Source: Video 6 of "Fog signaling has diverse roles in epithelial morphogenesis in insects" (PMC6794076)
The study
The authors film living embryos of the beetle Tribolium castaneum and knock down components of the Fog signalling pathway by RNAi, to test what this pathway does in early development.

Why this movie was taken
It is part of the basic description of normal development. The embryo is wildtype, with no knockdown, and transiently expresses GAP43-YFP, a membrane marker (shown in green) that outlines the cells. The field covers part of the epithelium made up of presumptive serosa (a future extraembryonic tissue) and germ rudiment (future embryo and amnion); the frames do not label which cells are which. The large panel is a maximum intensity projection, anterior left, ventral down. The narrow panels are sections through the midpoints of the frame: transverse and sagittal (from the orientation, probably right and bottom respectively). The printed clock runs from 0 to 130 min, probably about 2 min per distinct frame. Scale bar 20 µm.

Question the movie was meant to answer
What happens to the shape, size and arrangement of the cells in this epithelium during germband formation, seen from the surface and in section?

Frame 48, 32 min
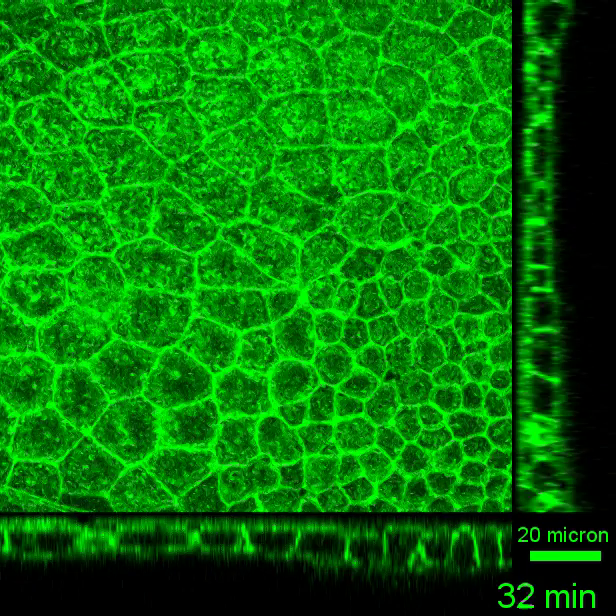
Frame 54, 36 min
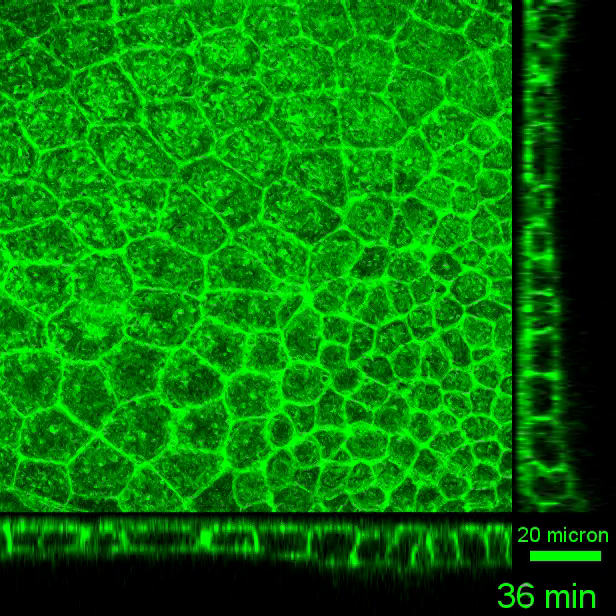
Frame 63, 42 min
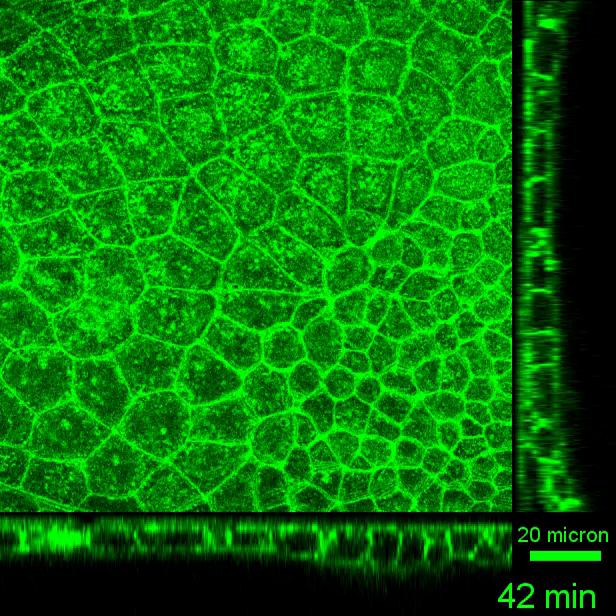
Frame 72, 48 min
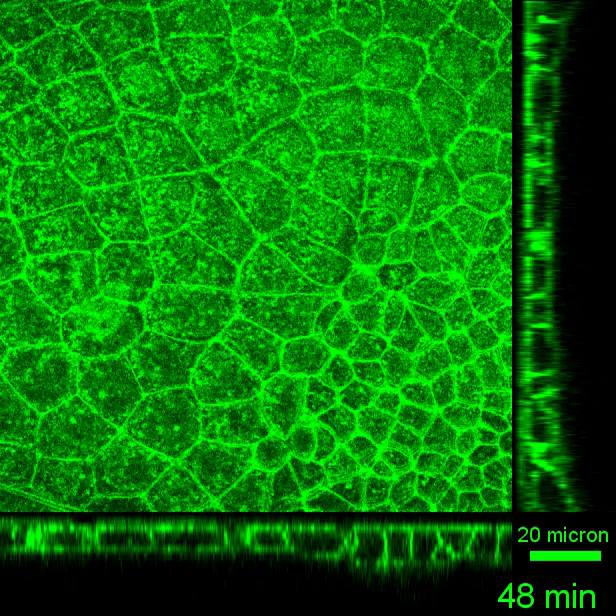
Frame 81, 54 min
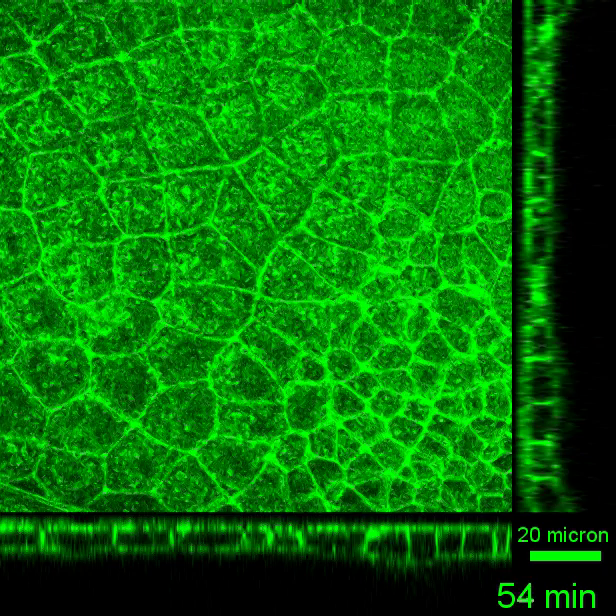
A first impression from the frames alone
Border cells divide late and one by one, as if they were a third population between rudiment and serosa. Seen: the posterior-ventral field divides in a loosely synchronous burst at about 14-28 min. Cells along its edge stay single and then divide individually until about 62 min, after rounding up, while large cells show no cleavage. Inference: the edge row may be a separate population, possibly presumptive amnion, receiving a delayed or graded cell-cycle signal from the fate boundary. Late division could also be released by stretch from the large cells. The background does not describe a timing rule like this.

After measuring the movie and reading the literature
Embryo-forming cells often divide later near the serosa
In one normal beetle embryo, 6 of 7 tracked embryo-forming cells beside the non-dividing serosa divided after the main burst (33-60 min against mostly 13-28 min), but cells a few rows in were sometimes late too, so it looks more like a gradient than a separate row, and its cause is untested.

What is missing comes first: distance from the serosa border could not be separated from position along the egg, there is no fate marker, and no embryo with a shifted border was tested. The cause is therefore open.

When the Tribolium blastoderm differentiates, germ rudiment cells divide while presumptive serosa cells stop dividing and flatten. The first reader saw edge cells of the small-cell field divide late and singly, and suggested a third population.

The observation holds. The movie has 66 distinct images two minutes apart. Edge cells round up and cleave cleanly at 46-48, 48-50 and 58-62 min. Followed backwards, these three are single from the first frame, so they are delayed first divisions.

I tracked cells from 12 min and timed 42 first divisions. Of the 7 within 16 um of never-dividing cells, 6 divide after 28 min; beyond 30 um only 1 of 29 does. Medians fall from 45 min at the edge to 29, 23, 20 and 19 min further away (rho = -0.77; -0.62 without row 1). A smooth fall over about 18 um fits better than a single step. Four of the ten late cells lie deeper than row 1 and one edge cell is on time, which speaks against a separate row; yet the four latest divisions are all edge cells, which speaks for one. The large cells that could be followed, four of four, did not divide by 58-66 min.

In Video 10, with the serosa border marked by the authors, all 8 timed edge cells divide later than all 11 timed interior cells (medians 85 and 71 min; 80 in between), but edge and second rows overlap and four cells could not be timed. Along that border, more anterior edge cells are mostly later than posterior ones, and in Video 11 the anterior rudiment lags several rows deep by eye. Both favour an egg-wide wave that happens to end at the serosa over a local border cue.

My reading: in the two embryos tracked, the rudiment's division, probably the 13th, is graded and comes last beside the serosa. Amnion identity and stretch are untested.

The source paper says the rudiment divides and the serosa does not, and plots one 13th-division time per embryo. Mann and Panfilio (PMC11274815) already allow for a division spread over several frames; what is left as new is the per-cell timing map. Two older descriptions of this stage were not read. Scoring was unblinded and neighbours are not independent. The decisive test is nuclear tracking with a serosa or amnion marker and a shifted border.

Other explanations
Descriptive rival: a discrete third population such as presumptive amnion (about 0.1). For: four latest divisions all in row 1. Against: 4 of 10 late cells lie deeper, 1 of 7 edge cells is on time, step fits worse; only one two-group step was tried, no three-group model, no marker.
Causes, given a gradient:
(a) Embryo-wide posterior-to-anterior or ventral-first wave (about 0.5). For: distance and axial position nearly coincide in Video 6; in Video 11 the anterior rudiment is large-celled several rows deep while posterior cells are small (by eye); in Video 10 the more anterior edge cells are mostly later (344, 463, 495 at frames 88, 80, 84) than the more posterior ones (437, 431, 185, 265 at 71, 73, 76, 71), although anterior cell 288 is at 71. Against: some interior cells at similar axial positions to late edge cells are early (512, 373 at frames 58, 54), but they also lie more ventrally.
(b) Short-range cue or graded fate at the border (about 0.3). For: exponential range of 18 um. Against: the trend along the border just given.
(c) Stretch from large neighbours (about 0.1). For: late edge cells touch expanding cells. Against: late cell 33 sits among small cells. Tension not measured.
(d) Second divisions: excluded in 3 cells from 0 min, unlikely in the others, single from 12 min.
(e) Projection or tracking artefact: unlikely for the raw-frame cleavages; possible for a few interior times.

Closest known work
Nearest opened: PMC11274815 (Mann and Panfilio 2024, passages read). The 13th division separates mitotic rudiment from serosa; if differentiation 'occurred over several time frames' the median frame was taken; strong zen1 knockdown spreads the division over an expanded region. Same: rudiment-only division, known not to be perfectly synchronous. Left as new: per-cell times against distance from the border (42 cells in one embryo, 29 timed in a second).
PMC6047830 (Benton 2018, passages read): later stage; tracked amnion-territory cells that stay stop dividing, those joining the embryo continue. No gradient of this division in the passages.
PMC6794076 (source, passages read).
Handel et al. 2000 and Benton et al. 2013, cited by the source for this stage, were not read and may already describe such a wave. PMC13569860 and PMC12705995 seen as abstracts only.

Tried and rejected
Watershed segmentation over-split large cells and was replaced by flow tracking with strips scored by eye. Discrete edge population: row exclusion and step-versus-exponential fit did not favour it. Against my own reading: my first draft said Video 10 shows no clear trend along the border; the same times show three of four anterior edge cells later than all four posterior ones, so I withdraw that. Video 10 cells 181, 289, 395 (row 1) and 341 (rows 2-3) had no clear time and were left out; 181 may be unmarked serosa. Their omission could bias the delay either way. Video 9 unusable; Video 11 viewed, not tracked.

